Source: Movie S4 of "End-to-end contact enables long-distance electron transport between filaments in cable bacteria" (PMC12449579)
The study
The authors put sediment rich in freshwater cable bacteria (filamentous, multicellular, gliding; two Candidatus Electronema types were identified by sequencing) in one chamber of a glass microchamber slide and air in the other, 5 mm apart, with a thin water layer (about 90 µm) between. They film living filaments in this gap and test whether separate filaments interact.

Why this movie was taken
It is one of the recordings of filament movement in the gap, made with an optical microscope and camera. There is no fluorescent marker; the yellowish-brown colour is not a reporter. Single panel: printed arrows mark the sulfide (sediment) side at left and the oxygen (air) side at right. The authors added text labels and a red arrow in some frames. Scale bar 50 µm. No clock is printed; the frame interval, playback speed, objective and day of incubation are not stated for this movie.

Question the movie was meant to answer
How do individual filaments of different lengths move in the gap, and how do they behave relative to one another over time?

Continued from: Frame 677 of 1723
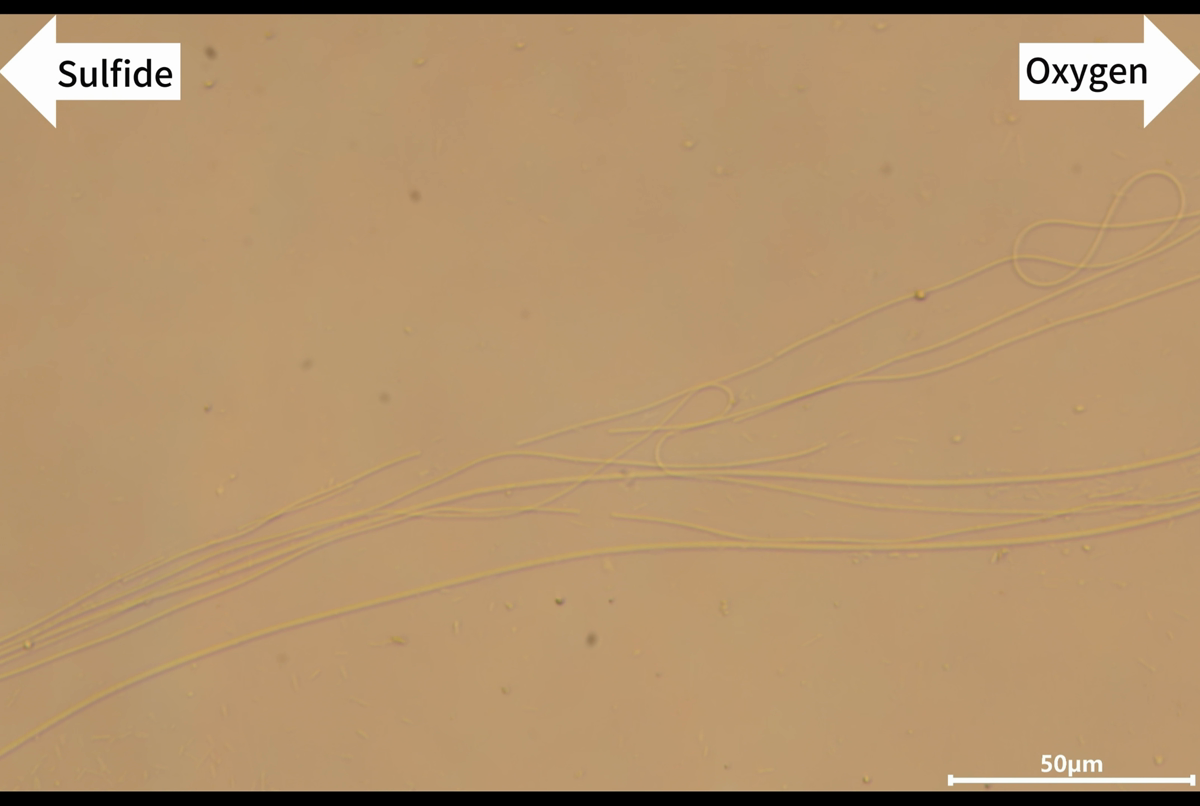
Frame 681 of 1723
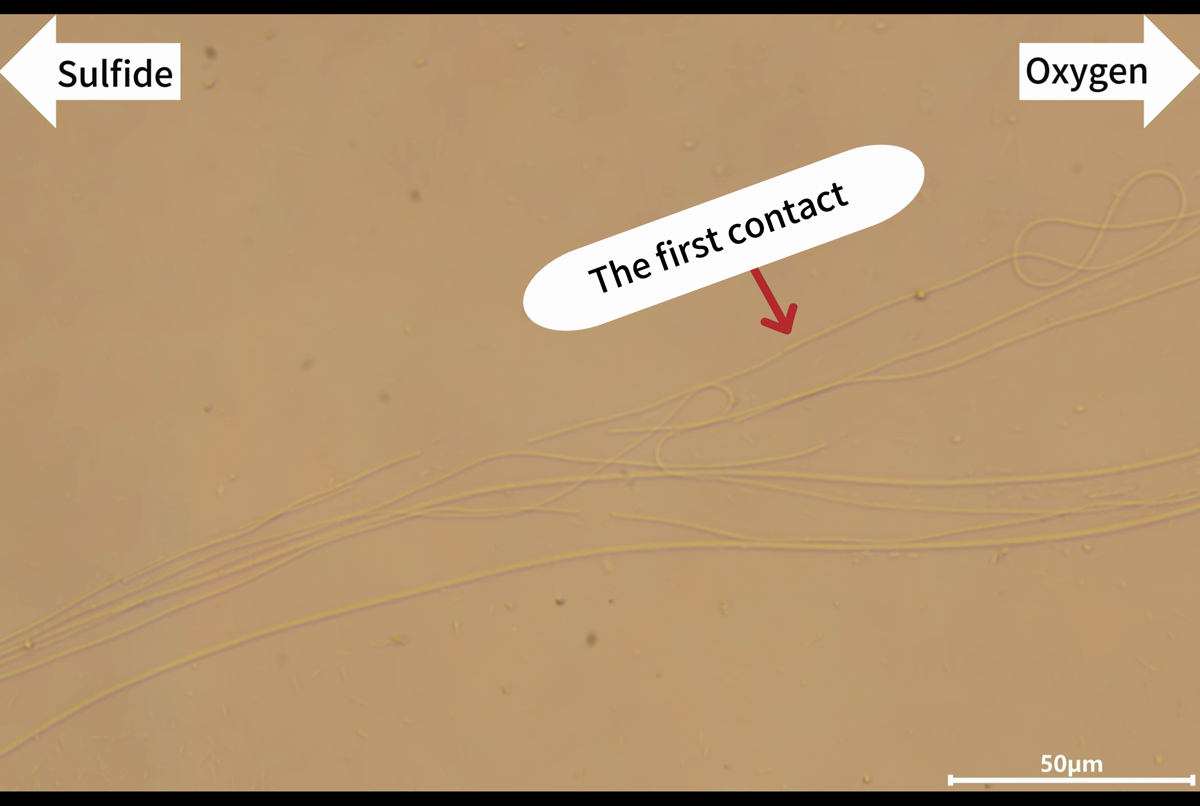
The short filament is still gliding toward the air, and the filament ahead keeps pace. The short filament's tail and the junction well beyond the hairpin each advance about 2 µm, in one step as the image refreshes, so the stillness just before was held-back motion.

The authors now mark this junction "The first contact", which supports reading it as the place where two filament ends meet. The partner has already been carried about 50 µm by this moment, so the label cannot mark the start of their interaction. The break does look slightly narrower than before, so the ends may have closed a remaining gap of under a micrometre, perhaps one filled until now by secreted material or by the rounded tips.

If closer contact had added a new push, the pair's pace or the coil should have changed. Neither does, so whatever couples these filaments was working before the ends looked this close.

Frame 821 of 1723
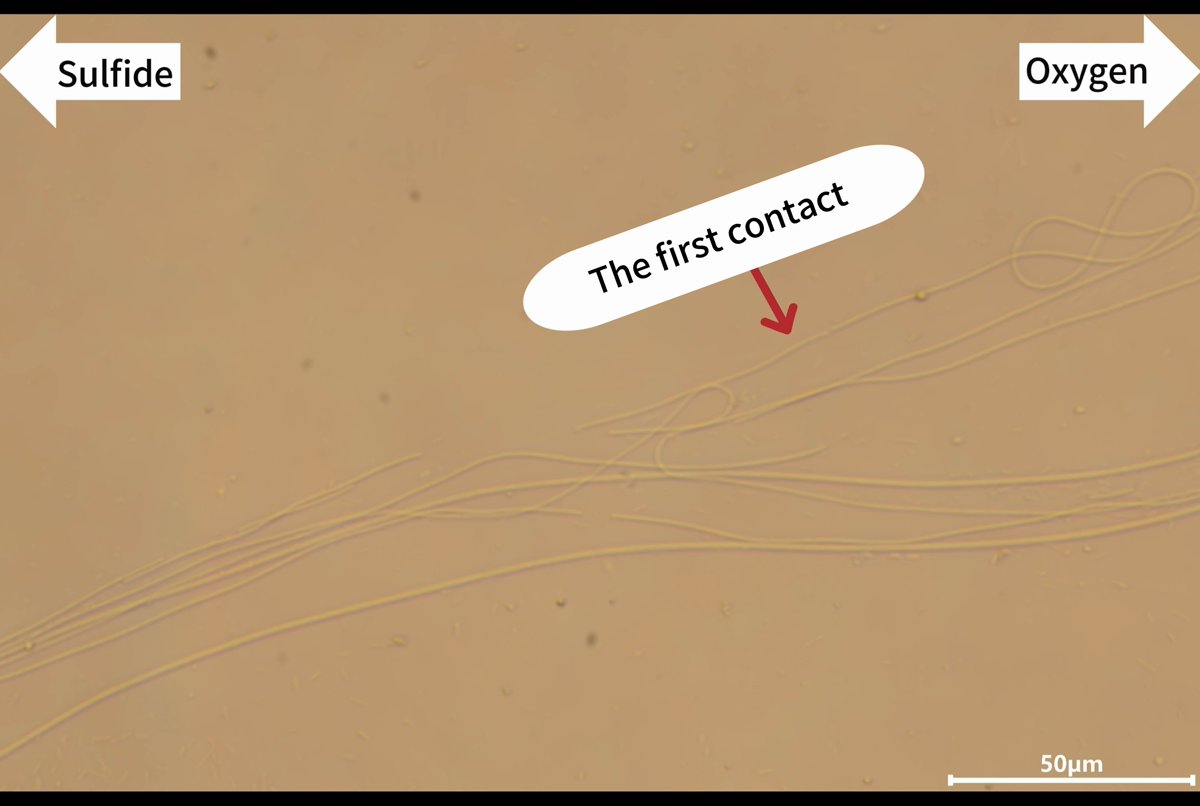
The paired filaments slow to a stop, and the short filament has just begun to reverse. The pair first carries on toward the air for about 12 µm, its pace falling from about 0.13 µm per frame to nothing, and then stands still through two image refreshes. At the last refresh the short filament's whole chain has stepped back about 1.5 µm. The thin break between the ends stays visible throughout, which argues against fusion.

The filament ahead was storing strain before the stall. The strand crossing the near lobe of its coil arches up by about 3 µm, and the far loop, nearly still until now, extends about 3 µm toward oxygen. As soon as the short filament steps back, that arch drops by about 1.5 µm and the partner's end follows it back by about half a micrometre. A strand that relaxes when its neighbour withdraws was probably being squeezed by it, so the newcomer was pushing.

Mounting resistance from the bent coil could account for the slowing and stall. Whether the stall triggered the reversal, or the cells were due to switch anyway, cannot be told from one event.

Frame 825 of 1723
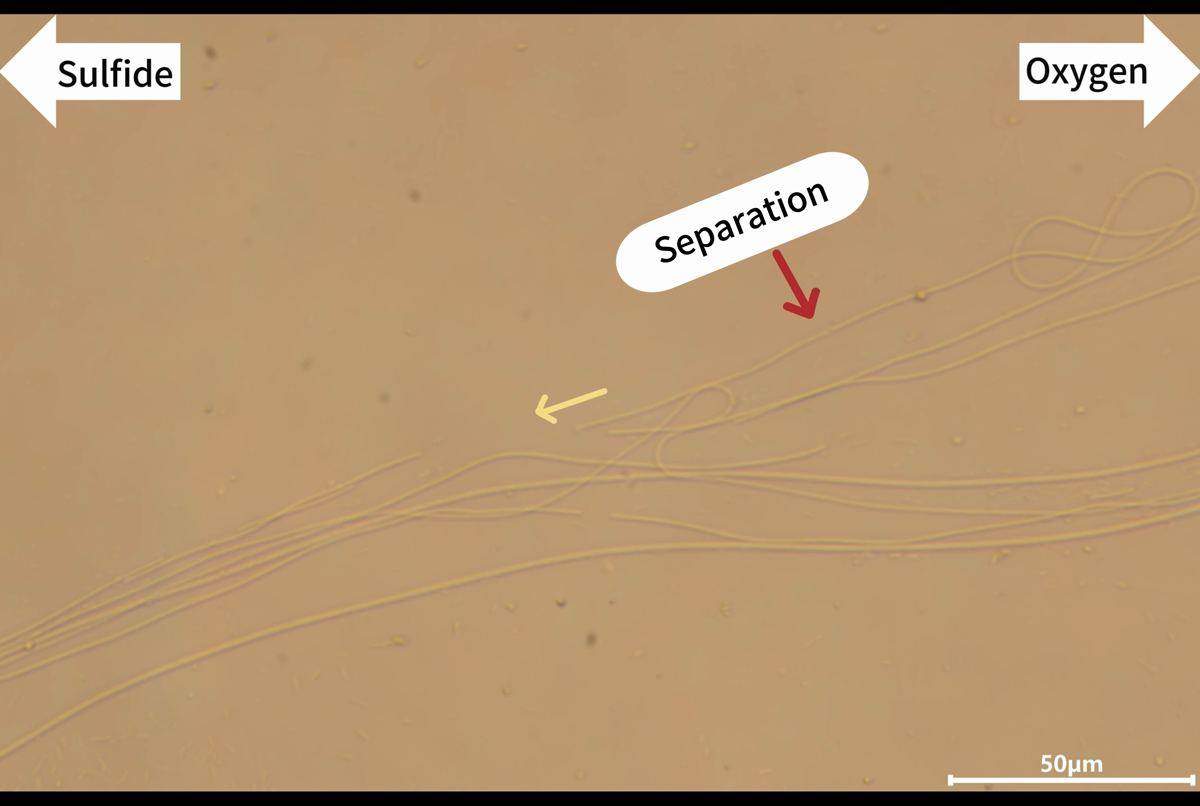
The encounter has just turned into a parting, although nothing moves within this very short interval, which falls between two refreshes of the picture. The authors now mark "Separation" at the junction and draw an arrow at the short filament's trailing end pointing toward sulfide. That agrees with the small backward step already taken by the short filament.

The gap between the tips is now wider than it was during paired travel, about 1.5 µm, so the partner's end is already being left behind. The short filament's leading end lies about 55 µm from its tail, on the sulfide side of that gap, so the whole chain is intact.

If the short filament now backs away alone, the end contact is weak and temporary, which argues against fusion. If it draws the other filament back for a long way, adhesion gains support. What triggered the reversal, whether contact, mounting resistance or local chemistry, cannot be seen here.

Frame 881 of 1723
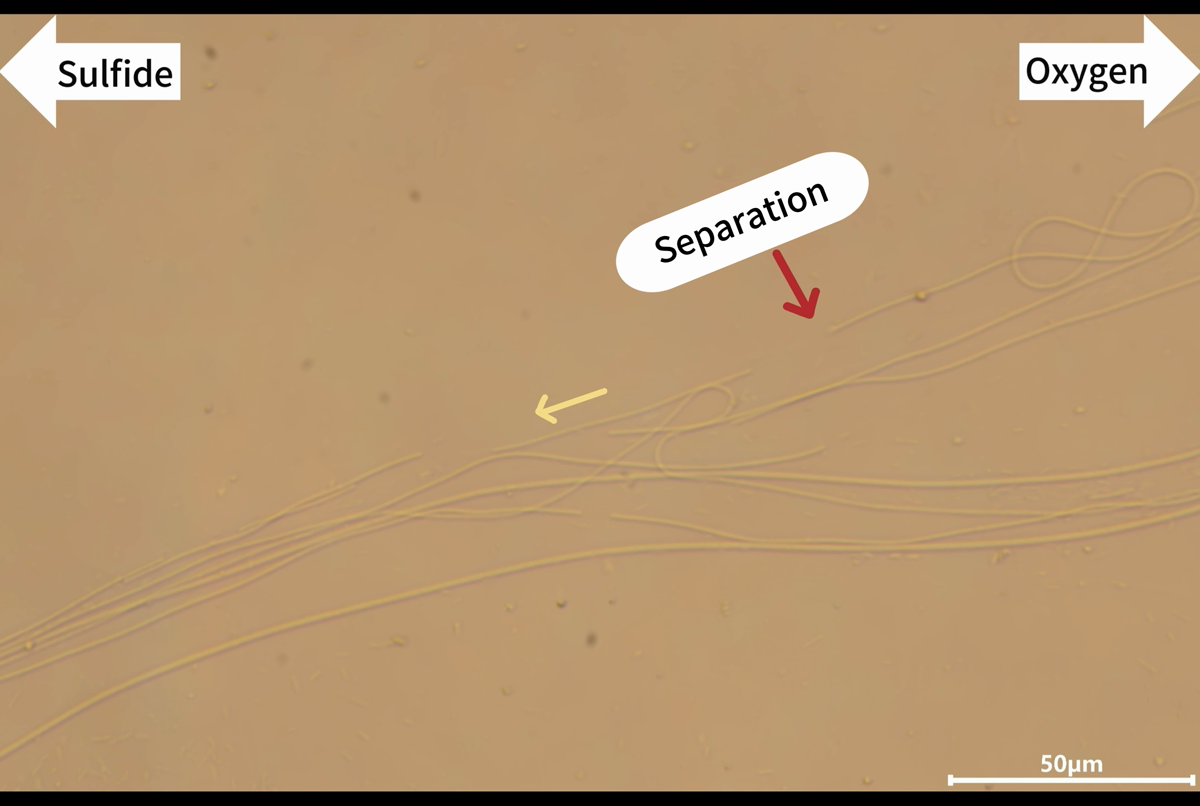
The short filament is gliding back toward sulfide alone, leaving the filament ahead behind. Its leading and trailing ends both retreat about 17–18 µm, so it keeps its length of about 55 µm and leaves a clear gap of similar size. The whole chain has changed direction, so its cells coordinate their gliding, as tracked cells do during reversals of gliding filamentous cyanobacteria (PMC12286601), and it returns along nearly the line it came by.

The clean parting argues against fusion or strong adhesion. The other filament's end does slip back, but by less than a micrometre here and about 1.4 µm in all, and then stops. The strand that had arched across its coil finishes flattening over the same stretch. This small recoil fits release of a push. The large coil itself stays, so grip on the glass probably holds most of its bends. Any electrical link across the ends would have been broken, though none was shown.

The short filament retreats at about 0.28 µm per frame, close to its pace when it first approached alone and about twice its pace with the partner. Travelling with the partner had therefore slowed it, as a load would.

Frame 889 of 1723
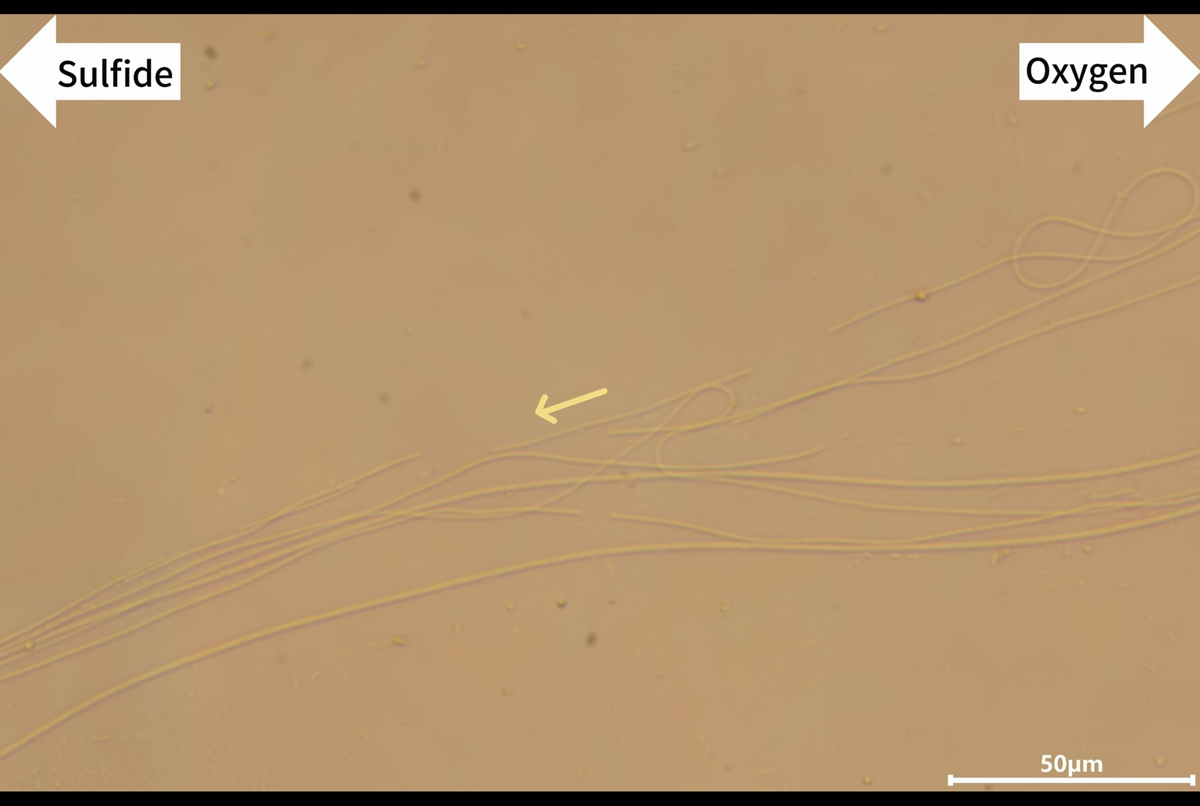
The two filaments stay apart, and nothing visibly moves over this very short interval. At its recent pace the short filament should have retreated about 2–3 µm, yet both its ends hold position, because the picture has not been renewed; no stop is implied. The filament ahead keeps its end and coil in place, neither following its former partner nor slipping back any further, so its recoil is complete. That fits a weak, temporary contact that left only a little elastic strain to release, with the rest of the coil held by grip on the glass. No filament visibly bridges the gap, although a thin strand of secreted material could be too faint to see.

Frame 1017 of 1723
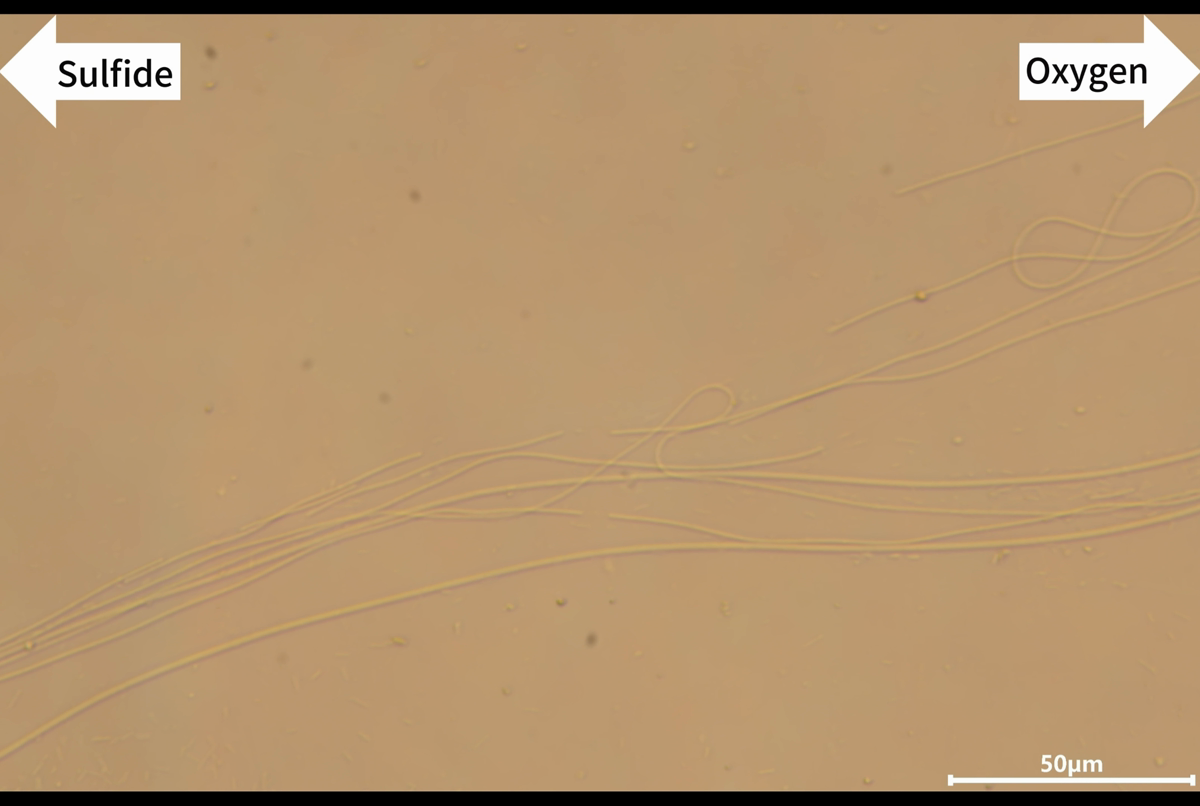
The short filament is still gliding alone toward sulfide and is slipping back into the bundle it came from. Its leading end has retreated about 40 µm, passing the hairpin, at nearly the same average pace as just after separation. It broadly retraces its outward route, as expected if it follows secreted material or neighbouring filaments; gliding cyanobacterial filaments also shuttle along lasting tracks (PMC12286601). The filament it left has not followed. After its slight recoil its end and coil stay put, which suggests that grip on the glass holds the bends.

A second filament is now gliding in from the oxygen side, its tip advancing roughly 50 µm toward sulfide while nearby particles and the coil hold still, so flow is not carrying it. It crosses open glass with no visible neighbour alongside, so a guiding filament is not essential, though an invisible trail is possible. Both movers head toward sulfide, perhaps responding to a shared gradient, but two filaments could do so by chance.

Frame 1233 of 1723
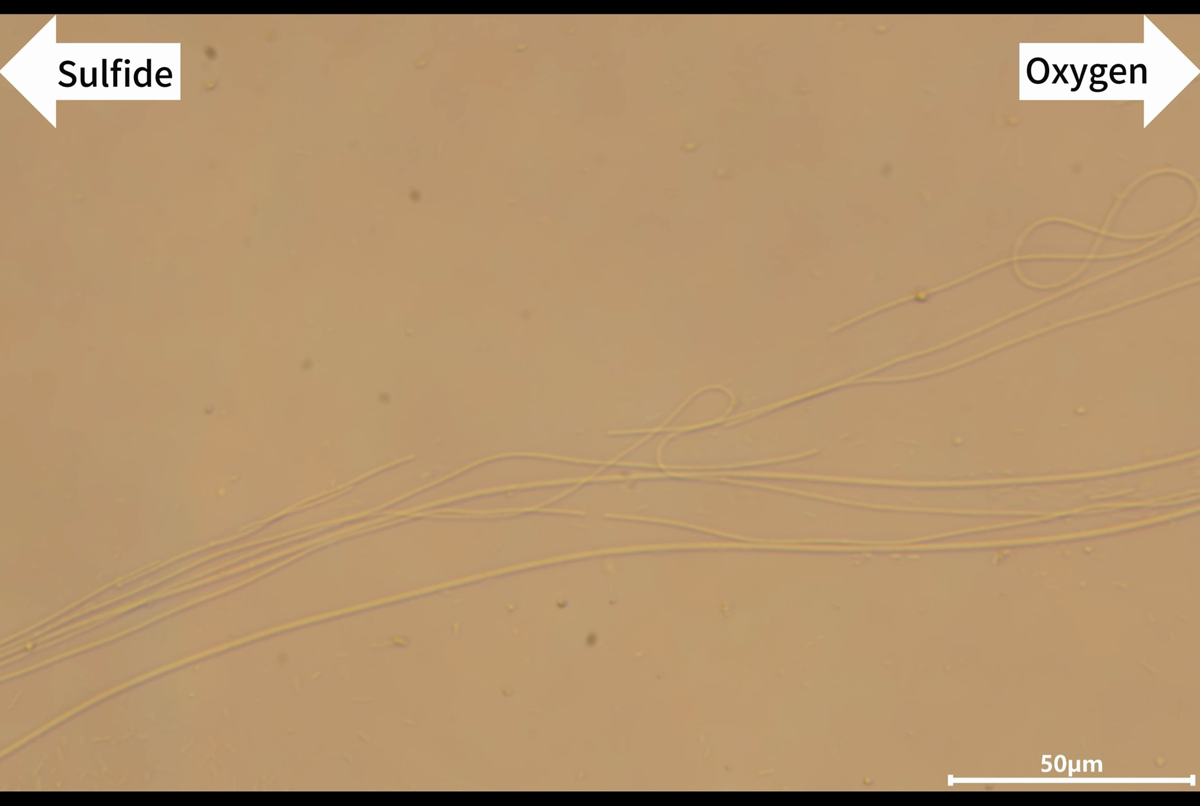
Both moving filaments complete long runs, and only one of them turns in view. The second filament glides about 85 µm deeper toward sulfide, stops, and retreats out of the field toward oxygen. Both its ends come into view, showing a whole chain of about 70 µm that stays nearly straight, so its cells probably switched direction together.

It turned over open glass with no other visible filament within roughly 20 µm, so this reversal did not need contact. That weakens contact as the necessary trigger for the short filament's turn; local chemistry or spontaneous switching are alternatives. Its return path lay about 4–5 µm from its outward one, which argues against a narrow fixed trail.

The short filament meanwhile keeps gliding through the bundle and leaves the field on the sulfide side as an intact chain, so its retreat from the partner covers well over 100 µm. Both filaments appear to double their pace partway through, together with the refreshing of the whole picture, so this is faster playback and not a response. Allowing for it, the second filament glides roughly one and a half to two times as fast as the short one.

The coil of the former partner keeps its shape.

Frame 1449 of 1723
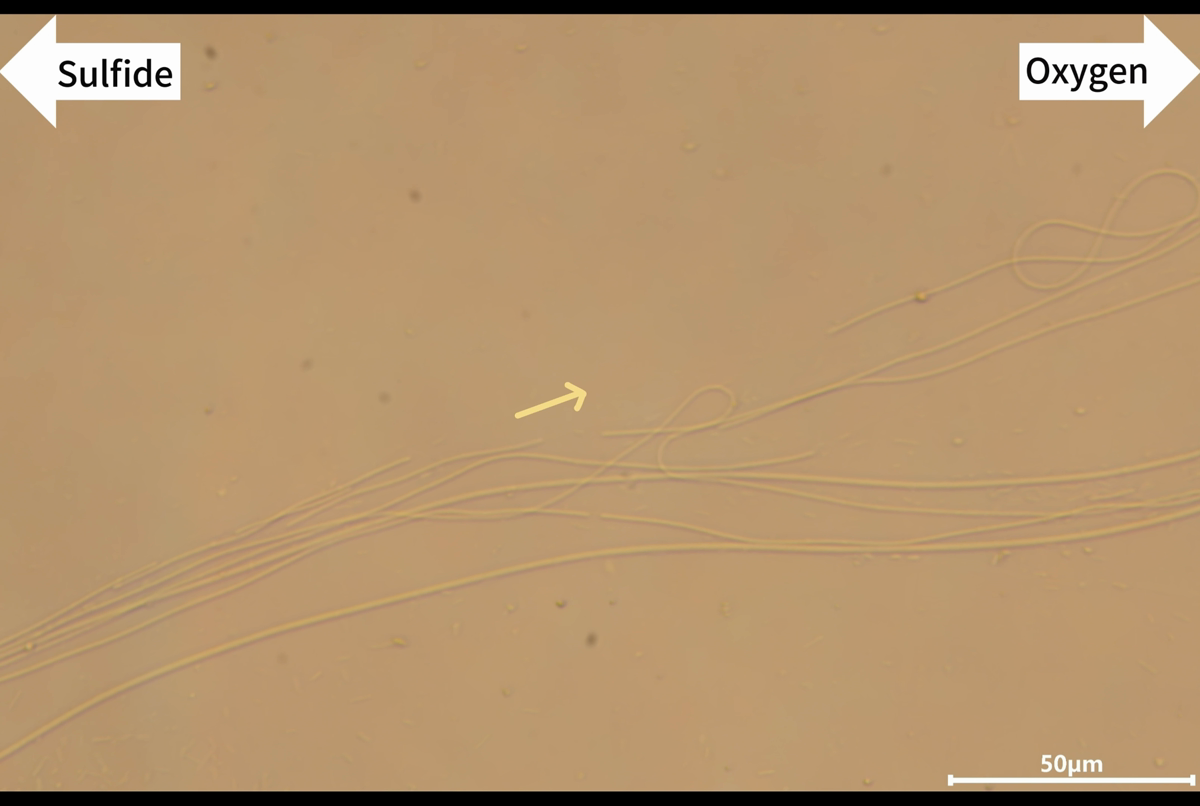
The short filament has come back for a second trip toward the air. After being out of view on the sulfide side, a chain of the same length, about 55 µm, re-enters the field at the same place. It glides up the same line through the bundle and clears the neighbour's tip, and its leading end now reaches about 25 µm beyond it. The authors' arrow marks the same heading. The turn itself happened just outside the field, so its identity rests on matching length, route and timing.

If it is the same filament, its chain has switched direction at both ends of its excursion, the second time far from its former partner. That fits repeated shuttling, driven by an internal rhythm or local chemistry, though an unseen encounter could also matter.

The former partner's end and coil stay put, still about 60 µm ahead. Retracing the route suggests guidance by neighbours or secreted material. A second meeting would test whether contact again goes with movement of the coil. The movie's faster playback ends during this stretch, so the filament's apparent slowing partway along is not a change in its gliding.

